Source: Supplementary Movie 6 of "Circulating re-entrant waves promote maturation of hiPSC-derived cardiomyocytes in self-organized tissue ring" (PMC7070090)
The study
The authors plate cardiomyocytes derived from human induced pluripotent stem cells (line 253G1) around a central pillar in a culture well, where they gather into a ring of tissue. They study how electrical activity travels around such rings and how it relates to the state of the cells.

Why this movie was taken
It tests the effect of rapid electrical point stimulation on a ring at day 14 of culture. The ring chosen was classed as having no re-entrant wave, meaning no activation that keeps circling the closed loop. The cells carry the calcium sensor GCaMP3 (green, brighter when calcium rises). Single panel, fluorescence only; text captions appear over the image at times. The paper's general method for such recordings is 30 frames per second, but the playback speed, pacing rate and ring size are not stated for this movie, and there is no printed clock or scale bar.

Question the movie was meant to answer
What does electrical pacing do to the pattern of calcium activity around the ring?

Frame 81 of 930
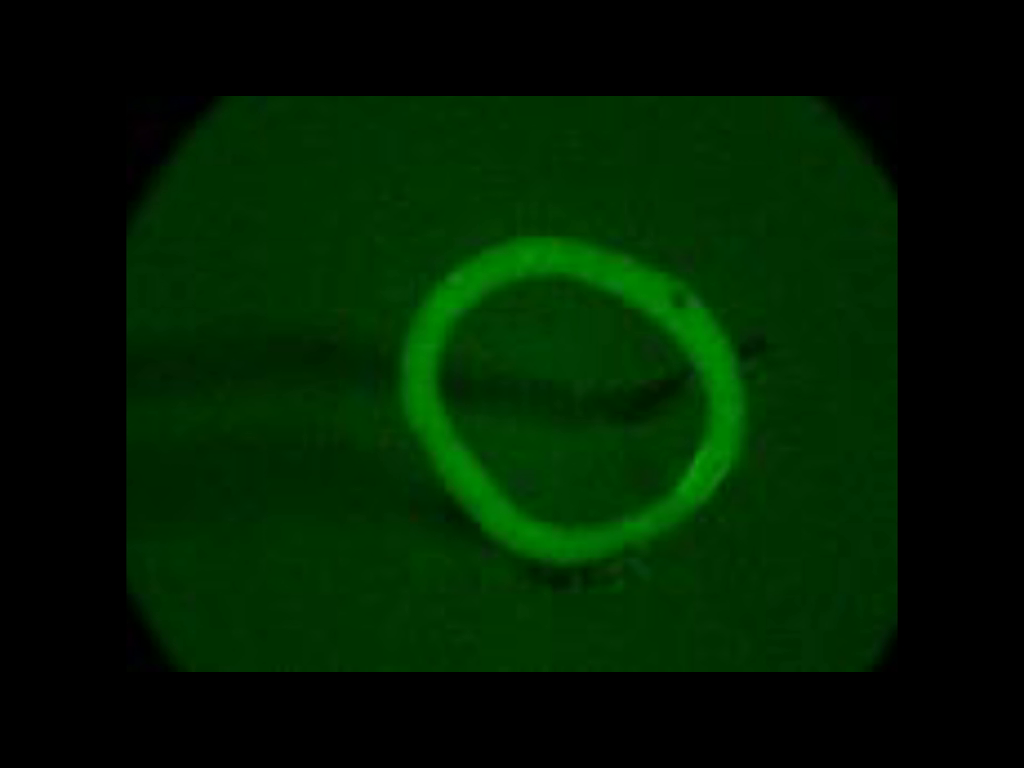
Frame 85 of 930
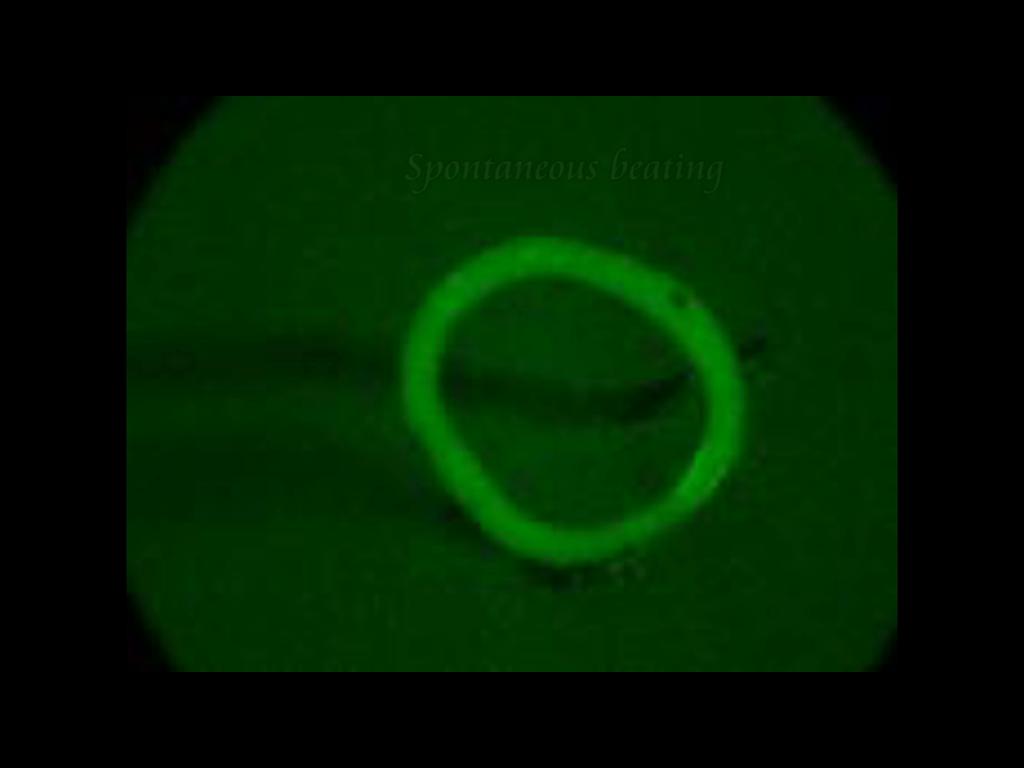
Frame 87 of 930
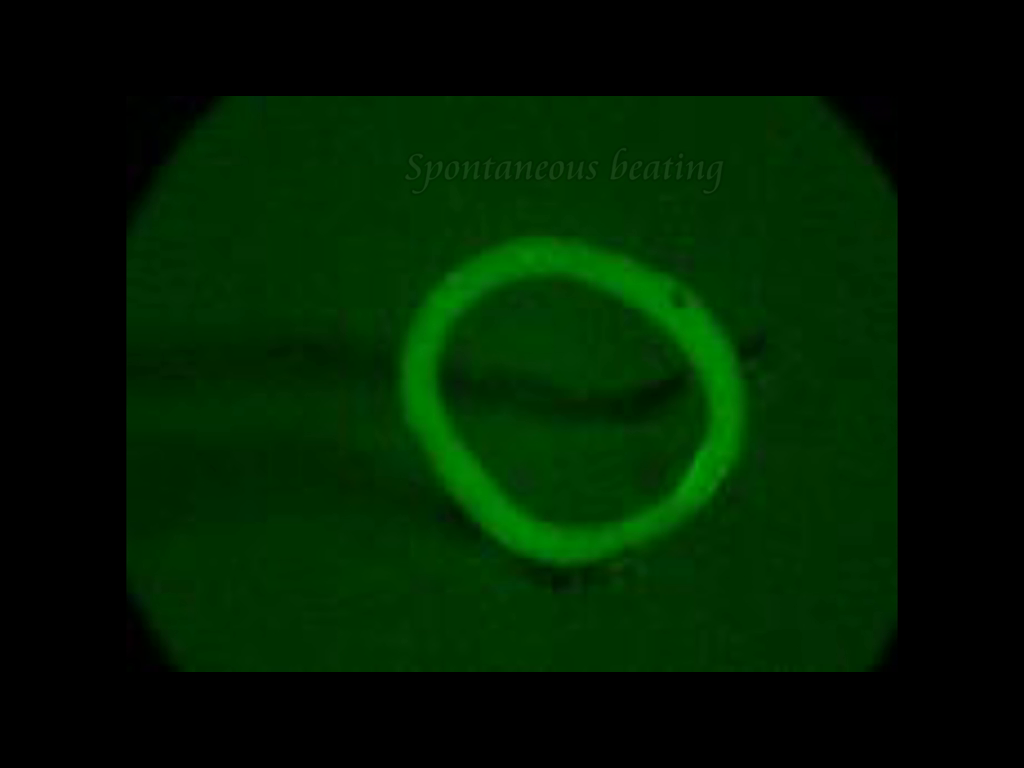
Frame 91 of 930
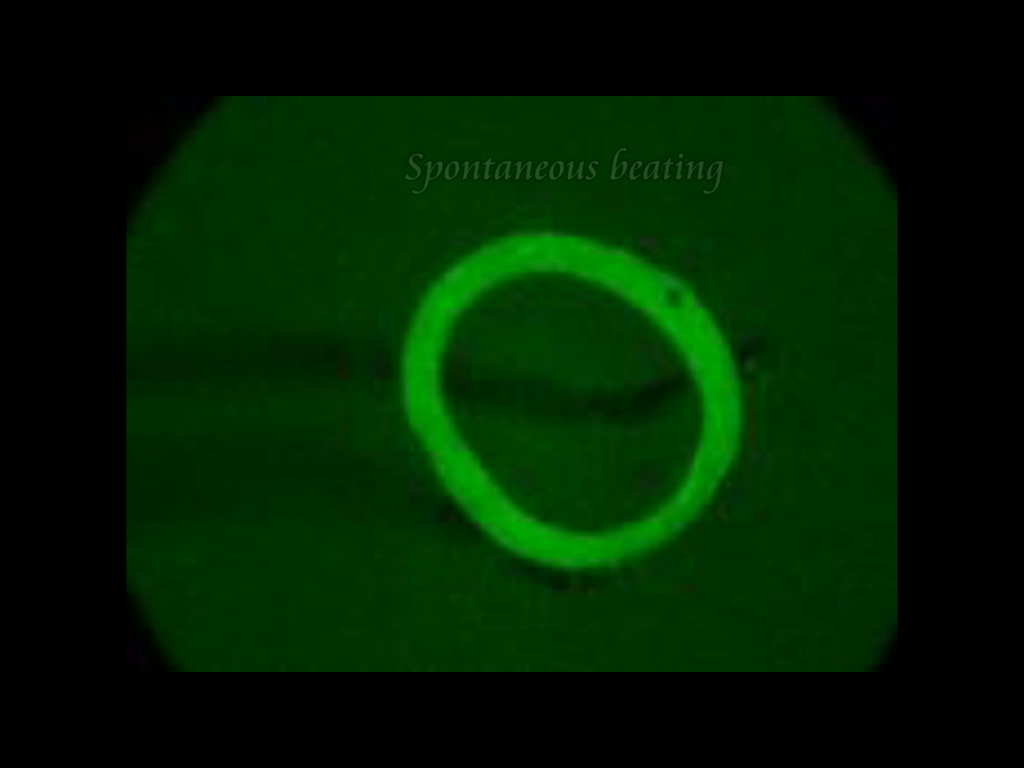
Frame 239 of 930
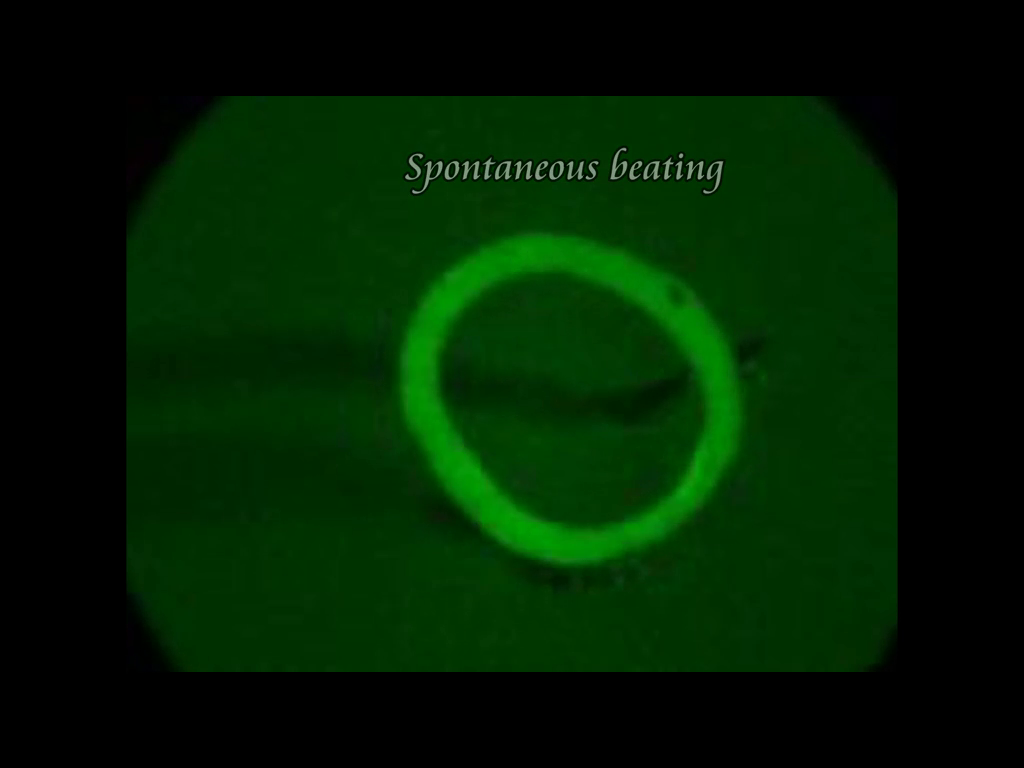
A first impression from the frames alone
Conduction becomes one-way between two unpaced beats while the beat interval barely changes. By the timings in the notes, the first three beats rise together in the lower and right walls and reach the upper left and top last. From the beat near frame 163 the right wall is last, about 4 frames after the lower wall. No stimulation caption is showing, and the kymograph keeps a spacing of about 25 frames. The lower-wall pacemaker therefore probably continued while one exit path failed. The ring acquired the one-way condition needed for re-entry before announced pacing, so pacing may have exposed a prepared circuit rather than made the block. Marginal coupling, electrode contact or an unannounced test pulse could be the cause. Confidence is high in the change and low in its cause.

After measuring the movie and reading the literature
Heart ring turns one-way before announced pacing
In one ring of human heart cells, the signal changed within one beat from spreading both ways to spreading one way, six beats before the announced fast rhythm began; the beat timing suggests, without proving it, that a stimulator was already driving the ring and kept driving it after the caption says it was off.

The test that would settle this, the stimulator log, is unavailable. There is one ring and one switch, and the staircase analysis below lacks a control in an unstimulated re-entrant ring.

The observation is right. In 3 of 3 first beats activity leaves the lower right of the ring in both directions and the top is last. In the next 6 of 6 slow beats, from near frame 163, it travels one way: lower wall, left, top, then right wall. The right wall's delay jumps from about 0.7 to 4.2 frames, by three timing methods. The lower wall keeps its 25.04-frame period. The delay arises within roughly ten degrees, in tissue pulsing by about 5%. No splice, shaft movement, drift step or brightness step occurs then. One method shows the delay creeping up over beats 1-3, so some gradual onset is possible.

The interpretation is weaker, because it assumes unpaced beats. From frame 301, 56 beats follow a staircase of six periods, 12.55 down to 10.04 frames, with 4 of 4 gaps between freely fitted breaks exactly ten beats long. I infer a programmed stimulator ramp; 4 of 5 breaks come after the OFF caption. The earlier period is twice the first step, and phase carries over. At 30 frames per second the rate would be 1.2 Hz, against about 0.3 Hz in zero-wave day-14 rings. So the stimulator probably, about 65%, drove the first nine beats as well. Against this stand the captions, unknown playback speed, no visible stimulus artefact, and a texture measure near the wires that rises only at announced pacing.

Why the right-going route was lost is untested. Conduction through the weak patch may have failed, or a second capture site near the right-hand wire may have dropped out. Nor was conduction the other way tested: the returning wave meets recently excited tissue in every slow beat. "One-way spread" is seen; "one-way block ready for re-entry" is not. True re-entry after OFF, entrained by a running stimulator, is not excluded either; path slowing and the shrinking return interval fit both.

Movie 2's zero-wave ring is two-armed in 2 of 2 cleanly timed beats, but unstimulated. The text, Figs 1-2 and supplements as read do not mention the switch or ramp. The nearest opened paper, PMC7031392, describes heterogeneity and paroxysmal waves in such rings; one-way block at defects is established. What is left is one beat-by-beat case, and a caution that this movie does not by itself demonstrate a wave sustained without pacing.

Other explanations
1. Natural lower-wall pacemaker with spontaneous block (the first reader's reading), about 30%. For: caption; steady lower wall; no stimulus artefact; no early texture change. Against: 2.0 ratio and phase continuity with the fast rhythm.
2. Loss of capture at a second electrode site, about 30%, conditional on the stimulator driving. For: wire-like ends near both walls. Against: earliest right-side sector in beats 1-3 is next to the patch, not at the wire end, though within timing noise.
3. Electrode or tissue movement, under 10%. No shaft shift or position step; movement along the focus axis untested.
4. Splice, speed change or display artefact, under 3%. One arm shifts, the other does not.
5. Two-way rather than one-way block at the patch: open. In 6 of 6 one-way slow beats the returning wave meets recently excited lower wall, so none tests right-to-lower conduction.
6. True re-entry after OFF: not excluded. For: no pause, activity persists, and the path gets slower (5.55 to 7.4 frames) as the cycle shortens. Against sole self-maintenance: the 10-beat staircase. The right-to-next-lower interval falls from 6.95 to 2.7 frames, which fits a driven line but also faster crossing of the patch in re-entry, so it does not discriminate.

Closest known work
Nearest, opened in passages: PMC7031392, the same group's tissue rings, mainly a model. It says heterogeneity makes persistent circulation hard and that waves start or stop paroxysmally, and cites older one-way-block and ring work. Left as new: one beat-by-beat case of a two-way to one-way switch at constant rhythm.
PMC10604593, opened in passages: review stating that defects most often produce re-entry through one-way block. Same principle.
PMC10850789, opened in passages: closed-loop hiPSC tissue with travelling waves; no such switch in passages read.
Not opened, abstract openings only: PMC5681702, PMC4533242, PMC11604714, pacing, heterogeneity or one-way block in re-entry, in models or whole hearts.

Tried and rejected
Tested and not found at the switch: cut, repeated frames, shaft shift, drift step, brightness step. Texture near the wire ends showed no change at beat 4 and a rise only from announced pacing; it counts mildly against early stimulation but is contaminated by moving ring edges. Windowed cross-correlation wrapped by a cycle in fast phases and was replaced. A first staircase fit used too wide a peak spacing, skipped beats and showed no 10-beat pattern; discarded as faulty, corrected in a check. Six- and seven-break fits keep the five breaks and add others (545; 613) with slightly worse BIC. Movie 5 control failed for lack of beats. Not run: the staircase fit on Movie 2's or Movie 5's re-entrant rings.

